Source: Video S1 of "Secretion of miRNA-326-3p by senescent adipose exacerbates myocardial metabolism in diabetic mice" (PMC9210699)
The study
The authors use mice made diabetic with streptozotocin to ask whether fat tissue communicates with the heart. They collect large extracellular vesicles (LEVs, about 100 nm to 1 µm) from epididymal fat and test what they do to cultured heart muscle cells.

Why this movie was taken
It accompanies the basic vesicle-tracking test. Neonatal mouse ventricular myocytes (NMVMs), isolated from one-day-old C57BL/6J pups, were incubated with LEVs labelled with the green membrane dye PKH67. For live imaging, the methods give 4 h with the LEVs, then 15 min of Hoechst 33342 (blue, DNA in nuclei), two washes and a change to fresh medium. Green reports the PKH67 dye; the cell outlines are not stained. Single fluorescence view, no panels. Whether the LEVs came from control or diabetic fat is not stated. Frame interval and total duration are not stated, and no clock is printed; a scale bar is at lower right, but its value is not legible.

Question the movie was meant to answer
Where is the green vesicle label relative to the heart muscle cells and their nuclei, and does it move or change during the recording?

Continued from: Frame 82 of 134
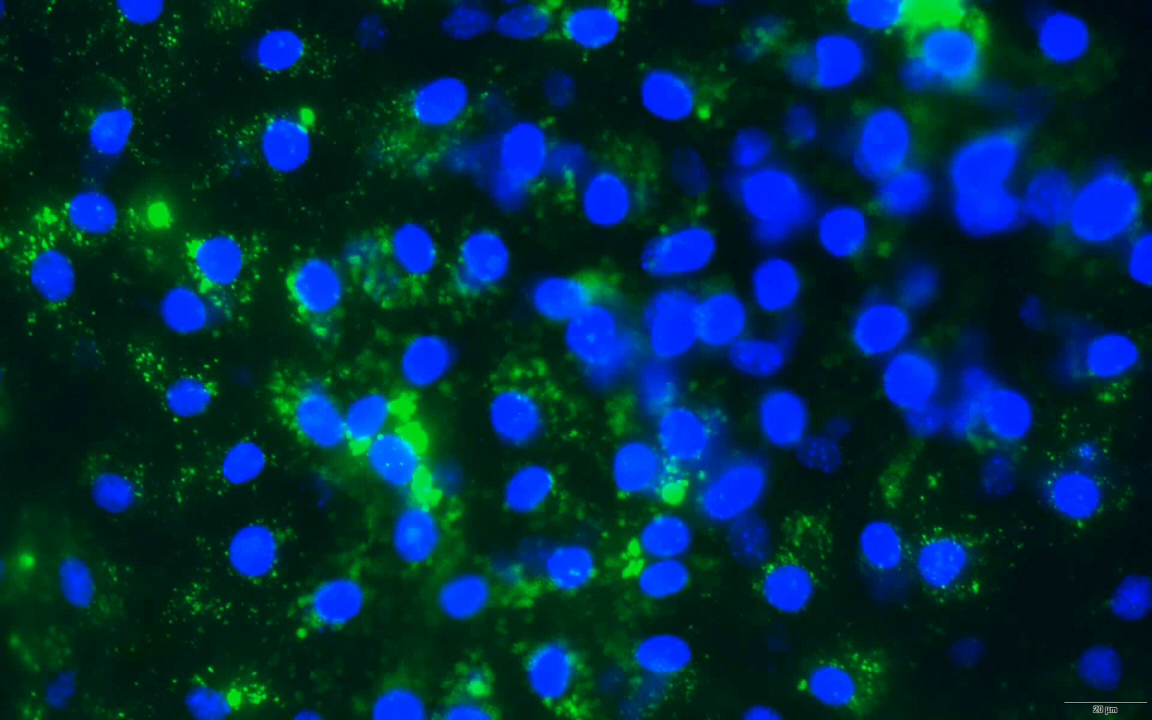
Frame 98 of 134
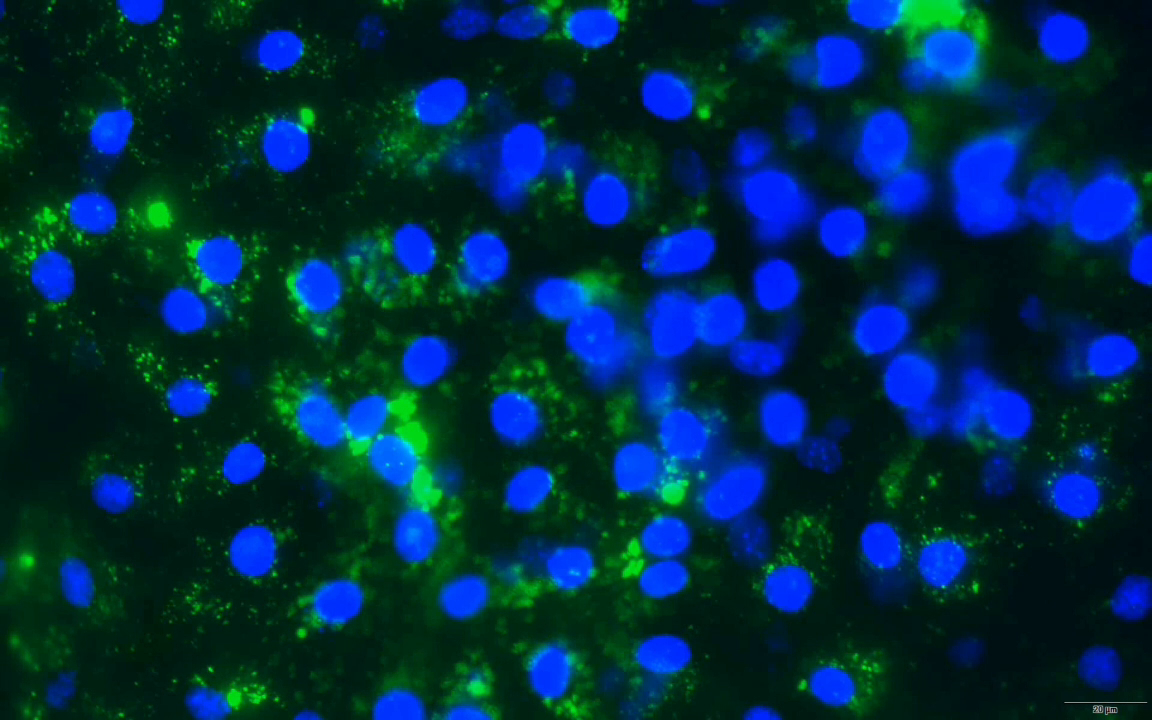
The recording shows no further movement of the myocyte sheet. Nuclei keep the outspread positions they reached at frame 82, and in the crowded group their overlaps and spacing are unchanged, with no inward pull that would mark another beat. The PKH67 puncta stay compact around the same nuclei and the large masses stay beside the same cells, with no visible uptake, fusion, dispersal or nuclear entry.

Nothing shifts by more than about 0.02 µm, so this is again a single pair of exposures held across the stretch, not cells watched at rest between beats. The slight offset between nuclei and label is held with it and probably reflects dyes sampled at different phases of a beat. The stillness adds no evidence on whether the vesicles are inside endosomes or lysosomes or bound to the cell surface.

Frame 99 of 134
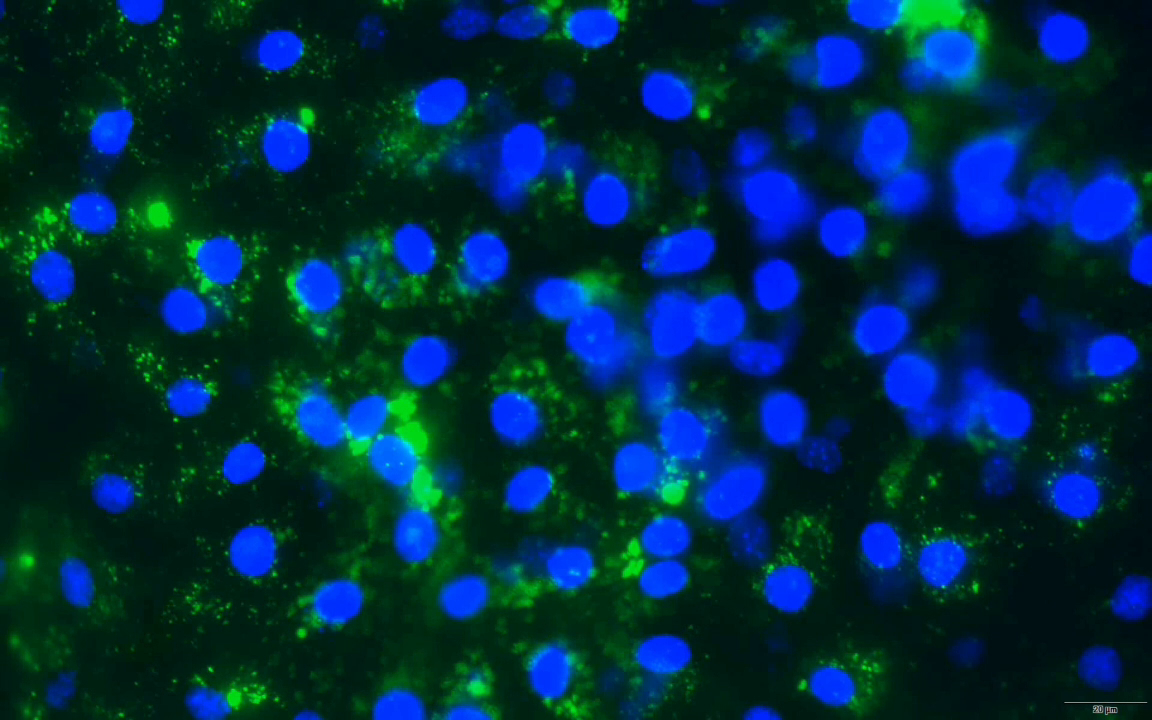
The myocytes and their vesicle label do not change over this single frame step. Nuclei in the crowded group keep the same spacing and overlaps, and the PKH67 puncta and the bright mass lodged between neighbouring nuclei stay compact and in place, so there is no sign of a new contraction or of further lengthening.

This is the same pair of dye exposures, still held from frame 82, so it says nothing about a pause between beats and cannot test for vesicle transport, uptake or fusion. The label stays densest beside and around the nuclei, with some spots over them, and whether it lies in endosomes or lysosomes or on the cell surface remains open.

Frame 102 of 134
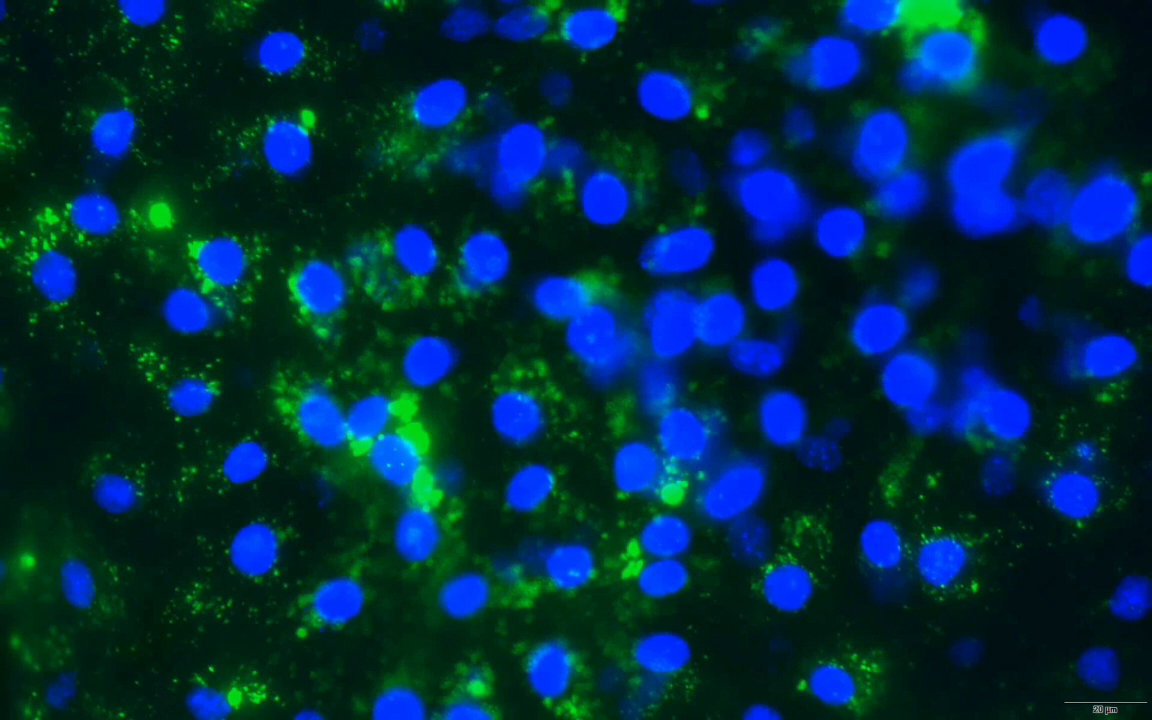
The myocyte sheet is probably caught shortening again. After an unchanged held view, nuclei along the left, upper and right sides shift inward by roughly half a micrometre and at most about one, while those near the middle hardly move. The pull is uneven: the large overlapping nuclei of the crowded group shift by about 0.6 µm, but several lower-right nuclei barely move, so a focus-related magnification change alone fits poorly. The step is smaller than the earlier contraction, so these exposures may catch a weak beat or only its start or end; it gives no beat rate.

The PKH67 label moves inward with them, by about a third of a micrometre. The large mass on the left and puncta beside several right-hand nuclei take small inward steps, staying compact rather than streaking, as expected if little movement fell within the exposure. This again fits vesicle material attached to or inside the cells and carried by them, not transported singly. No new uptake, fusion or nuclear entry is visible.

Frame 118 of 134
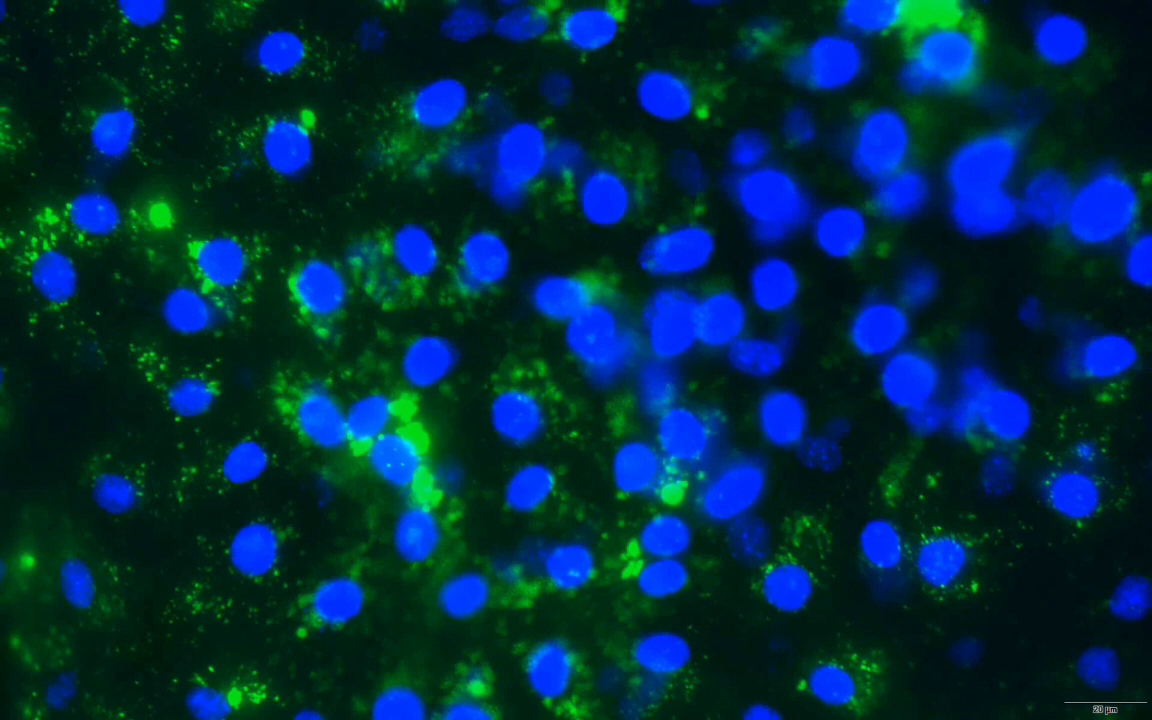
The recording shows no movement of the myocyte sheet after the small inward step at frame 102. Nuclei keep their spacing in the crowded group and along the edges, and the PKH67 puncta and large masses stay compact beside the same nuclei. No outward return completes the step, so whether it was a weak beat or one phase of a larger one remains open.

The timing is now clear: the changes came at frames 22, 42, 62, 82 and 102, exactly 20 frames apart, with nothing moving between them. So regular a rhythm reflects how the movie was assembled, each recorded image being held for 20 frames, not the heart cells' own pacing. Up to here the movie contains only six real samples of the culture, separated by an unknown interval. They are enough to catch different phases of beating and to see the label carried along, but not to measure beat rate or follow single vesicles.

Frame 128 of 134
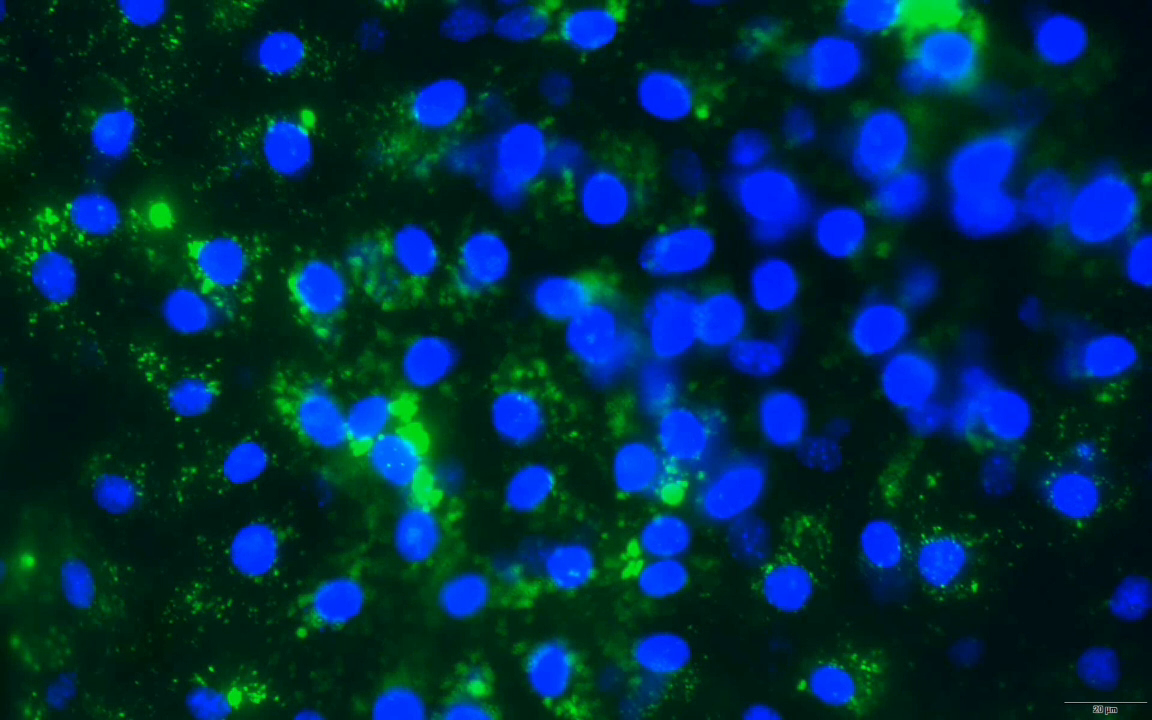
The recording still gives no new sample of the myocyte sheet. Nuclei in the crowded group keep their overlaps and spacing, those along the edges stay put, and the PKH67 puncta and large masses remain compact beside the same nuclei, all in the positions of frame 102.

The 20-frame rhythm predicted a change at frame 122, and none came. A new exposure catching the cells at the same phase of a beat would still show small shifts of nuclei or label; here both stay in place to within about 0.03 µm. The last pair of images is therefore simply held longer than the others. The stillness shows neither a pause between beats nor that the culture has stopped beating.

No uptake, fusion, transport or nuclear entry of label is visible. The label is still densest around the nuclei, which fits endosomes or lysosomes without excluding vesicles bound to the cell surface.

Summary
Neonatal heart muscle cells, given fat-derived vesicles for 4 h before filming, already carry PKH67 label at frame 1. Fine puncta are densest around the nuclei, and larger masses lie beside a few. The movie holds only six real pairs of images, renewed at frames 22, 42, 62, 82 and 102, with the last held to the end. Between them the sheet moves as a mechanically linked tissue. Peripheral nuclei shift inward by about one to two micrometres at frame 22, while the label barely moves. At frame 42 many peripheral PKH67 puncta are short streaks pointing roughly toward the middle. At frame 62 nuclei move partly back out and the streaks become dots again, and at frame 82 nuclei return to within about 0.1 µm of their starting places. A smaller inward step of about half a micrometre comes at frame 102. The label moves in the same direction at 42, 62, 82 and 102. Contraction and relaxation explain this best, because central nuclei move least and neighbours differ. The two dyes were probably exposed at slightly different moments. With held images and an unknown interval, neither beat rate nor pauses can be measured. Throughout, label stayed around the same nuclei, with no visible uptake, release, fusion or directed transport.

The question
The movie answers this partly. PKH67 lies mainly around nuclei, as puncta and masses, at a density about three times higher against the nuclear edge than in the regions farthest from nuclei. About half the nuclei in frame 1 have bright spots over them. These stay with the label when nuclei shift at frame 22, so they are dye rather than DNA, and could lie above or below. The label moves: comparing frames 22, 42, 62 and 82 shows inward displacement and streaking, then return, probably because beating cells carry it. Its distribution is otherwise unchanged, with about nine in ten bright puncta found again within a micrometre at frame 82. This supports material attached to cells, and perinuclear clustering fits endosomes or lysosomes. Internalisation is not proven, because cell outlines are unstained and surface-bound label would move too; in another study, dye from such preparations seemed confined to the membrane of cardiomyocytes [PMC5699187]. Six samples at unknown times prevent any conclusion about intracellular transport.

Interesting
1. Shortening converges on the middle of the field (frames 1, 22, 42, 62), not on the crowded group of the close-up, whose large nuclei are themselves drawn inward by over a micrometre. The middle may be a stiff or strongly contracting focus. I am confident of the convergence, less so of its cause. Fast brightfield and calcium imaging with wider fields, plus a contraction blocker such as blebbistatin, would test this.

2. The crowded group shows roughly a third as many puncta per area as the cells on the left. Cell type, crowding or limited vesicle access could explain this. I am moderately sure of the pattern, though these nuclei are partly out of focus and blurred label may hide puncta. Troponin and vimentin staining with confocal stacks, at several plating densities, would separate these explanations.

3. Large PKH67 masses persist beside the same nuclei, and puncta remain around the same nuclei after the shape changes of beating. The masses could be vesicle clumps, crowded lysosomes or dye aggregates, and some label may be dye on co-isolated lipoproteins or protein, which other work shows can transfer to cells [PMC5699187]. I am confident the masses persist, but not of their identity. Dye-only and vesicle-depleted controls, LAMP1 staining and quenching of surface fluorescence would help.

